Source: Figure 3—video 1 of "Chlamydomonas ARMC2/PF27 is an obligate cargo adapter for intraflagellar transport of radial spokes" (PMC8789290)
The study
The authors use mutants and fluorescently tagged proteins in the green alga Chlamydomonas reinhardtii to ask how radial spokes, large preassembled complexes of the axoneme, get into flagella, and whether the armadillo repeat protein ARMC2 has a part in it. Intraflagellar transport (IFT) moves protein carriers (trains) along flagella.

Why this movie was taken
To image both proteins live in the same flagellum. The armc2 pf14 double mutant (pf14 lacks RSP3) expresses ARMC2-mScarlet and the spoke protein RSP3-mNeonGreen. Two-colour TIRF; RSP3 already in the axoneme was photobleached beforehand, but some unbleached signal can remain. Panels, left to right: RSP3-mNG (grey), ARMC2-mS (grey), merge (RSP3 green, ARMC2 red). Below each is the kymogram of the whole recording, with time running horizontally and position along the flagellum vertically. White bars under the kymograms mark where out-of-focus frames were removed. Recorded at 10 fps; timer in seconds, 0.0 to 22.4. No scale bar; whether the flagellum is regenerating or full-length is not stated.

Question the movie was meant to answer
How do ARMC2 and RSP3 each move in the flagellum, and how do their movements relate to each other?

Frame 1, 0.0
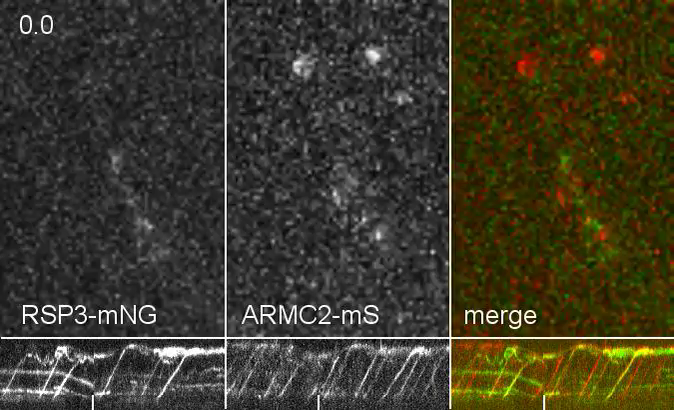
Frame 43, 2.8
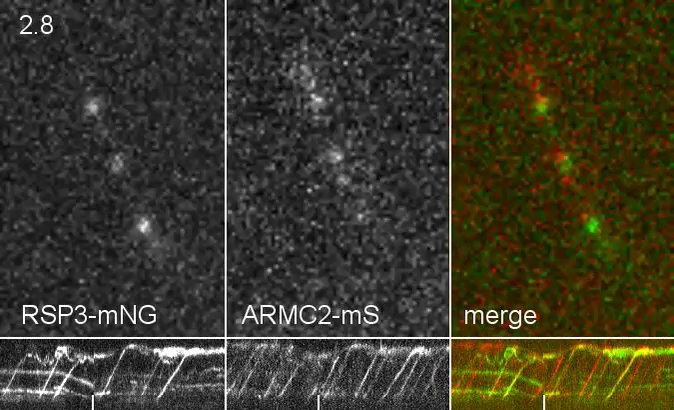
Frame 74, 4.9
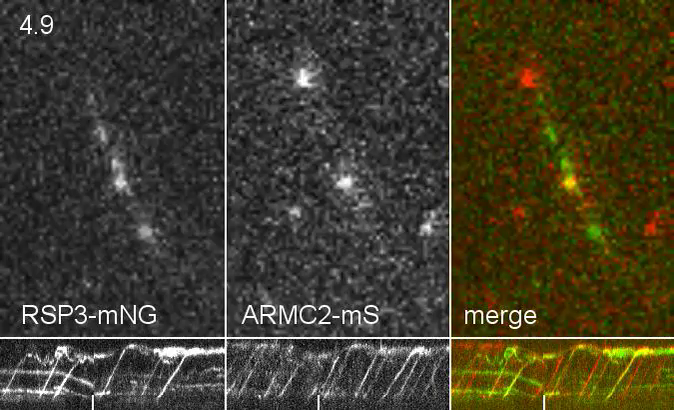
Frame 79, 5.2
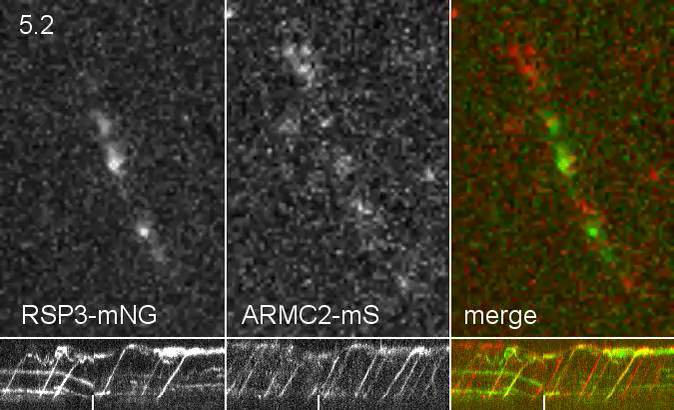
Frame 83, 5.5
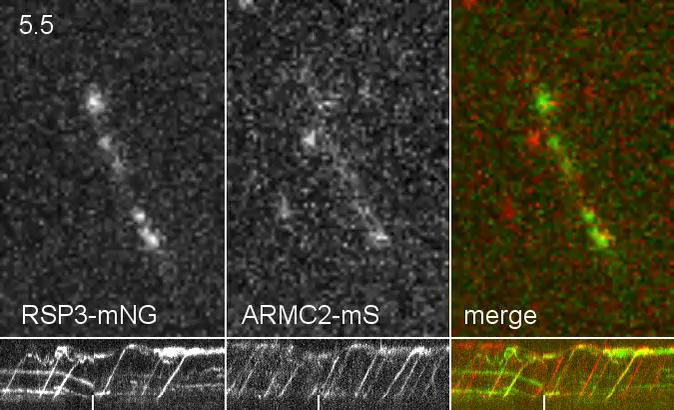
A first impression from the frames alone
Spoke cargo stops short of the tip while ARMC2 ends up further out. Seen: an RSP3 spot travels outward with weak, intermittent ARMC2, then stops in the distal flagellum. By 2.8 s ARMC2 lies tipward of it, and by 3.8 s RSP3 lies nearer the base with no ARMC2 spot on it. Established: many IFT cargoes unload at the tip and then diffuse. Inference: the spoke may come off its train before the turnaround, leaving ARMC2 on the train. This would put the ARMC2-spoke release step upstream of train remodelling at the tip. ARMC2 was already present at the tip, so identity is uncertain.

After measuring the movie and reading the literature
One spoke cargo stops short of flagellum tip
In one event, in one algal flagellum, a radial-spoke cargo stopped about one micrometre before the tip and then drifted back; whether its carrier protein went on without it cannot be told, because most of the carrier signal at the tip was there already.

The deciding test cannot be run: no train marker was imaged and the tip ARMC2 was not bleached, so where the spoke's own ARMC2 went is open. The substitute tests came out weak or against.

Radial spokes ride intraflagellar transport trains with the adapter ARMC2. The source paper concludes that both dwell at the tip and separate there. The first reader noticed a spoke that seemed to stop earlier.

The stop is real, in 1 of 6 RSP3 arrivals in one flagellum. An RSP3 spot runs outward, slows, holds one position from 2.6 to 3.1 s, and drifts back. It stops 37 pixels, roughly 1.1 um by a speed-based calibration, below the ARMC2 tip pool. The flagellum does extend that far: an ARMC2-only train runs out to the pool by 4 s, and RSP3 reaches nearly the same rows after 5.5 s. The colours are registered to within 3 pixels, and the spot brightens while stopped.

Most of the tipward ARMC2 is not the spoke's own. The pool is present from the first frames and does not rise above its earlier level when the spoke arrives, whereas a later solo train nearly doubles it. That train also passes the stopped spoke at 3.3-3.8 s, so the picture at 3.8 s says nothing about the spoke's own adapter.

A faint ARMC2 streak at 2.4-2.9 s moves with the spoke and seems to continue 7-10 pixels beyond it. Two consecutive frames with such an offset never occur on five other tracks (0 of 103 pairs), but occur in 4 of 22 pairs on this same dim track while the two still travel together. ARMC2 signal is above background both on a path moving on and at the stop itself. The parting of spoke and adapter is therefore not shown.

I hold early unloading of this one spoke, followed by diffusion, at about 60%, and ARMC2 riding on without it at about 30%. A pause of the whole train, or a second RSP3 copy going on unseen, remains possible; there is a small green rise at the tip. One further arrival, track 5, is ambiguous.

A general claim that release precedes train remodelling is not supported. The paper followed 15 complexes and found release from the tip dwell concurrent with RSP3 movement. It mentions, without data, ARMC2 unloading along the shaft, so early unloading is a known kind of behaviour. What is left as new is one RSP3 stop short of the tip. Two likely earlier papers could not be opened. It is a modest lead.

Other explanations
Rivals 1 and 2 concern ARMC2 and can hold together with early unloading.
1. Tipward ARMC2 is only the old tip pool plus the solo train passing at 3.3-3.8 s: about 90% for most of the tip signal. For: pool present from the first frames, no rise on arrival. Against as a full account: red streak at 2.4-2.9 s.
2. ARMC2 stopped or came off with the spoke, then bleached or diffused: about 50%. For: red at row 90 above null (40 against 7), noisy offsets; paper says mScarlet bleaches more readily and ARMC2-3xTAG can unload along the shaft. Against: red streak up to row 80.
3. The whole train paused: about 12%. Against: pauses before the tip reported very rare. For: cannot be excluded without a train marker.
4. Tip lifted out of the green TIRF field, or a second RSP3 copy went on: about 10%. For: RSP3 at the tip brightens abruptly at 5.5 s; green at rows 45-70 is 14.0 at 2.8-3.6 s against 3.3, sd 5.4, before. Against: the bright spot holds one row, then comes back.
5. Misregistration: rejected, offsets -3 to +2 px.

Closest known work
PMC8789290 (source, opened) is the nearest: same two proteins and the same separation, but at the tip after a joint dwell, in 15 complexes; unloading along the shaft mentioned only for ARMC2, data not shown. Left as new: one RSP3 stop about 1 um short of the tip.
PMC5662288 (opened at passages): trains rarely pause or reverse before the tip; kinesin-II detaches at the tip; no cargo-adapter pair.
PMC11373600 (opened at passages): ARL3 releases ODA16 from IFT in trypanosomes, proposed nearer the base; different adapter and place.
PMC4519115 (abstract, opened): GFP-tubulin moves by IFT and diffusion; no early drop.
PMC11879689 (search result only, not opened): ARL3-mediated ODA16 release.
Wren 2013 and Craft 2015 are recalled leads for en-route cargo unloading; the ids tried were not in the open collection, so they are untested.

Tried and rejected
Misregistration: rejected. Focus loss as cause of the stop: RSP3 brightens during the stop. Flagellum ending at the stop: rejected. Step in tip ARMC2 from track 1: not found, though the measure detects the solo train. Red-green separation as proof of parting: rejected, because track 1 shows it in 4 of 22 frame pairs while co-migrating, despite 0 of 103 on tracks 2-6. Continue-or-stay test: undecided. The noise estimate in a check lacked flank subtraction and was replaced in a check. The red centroid in a check was unstable.

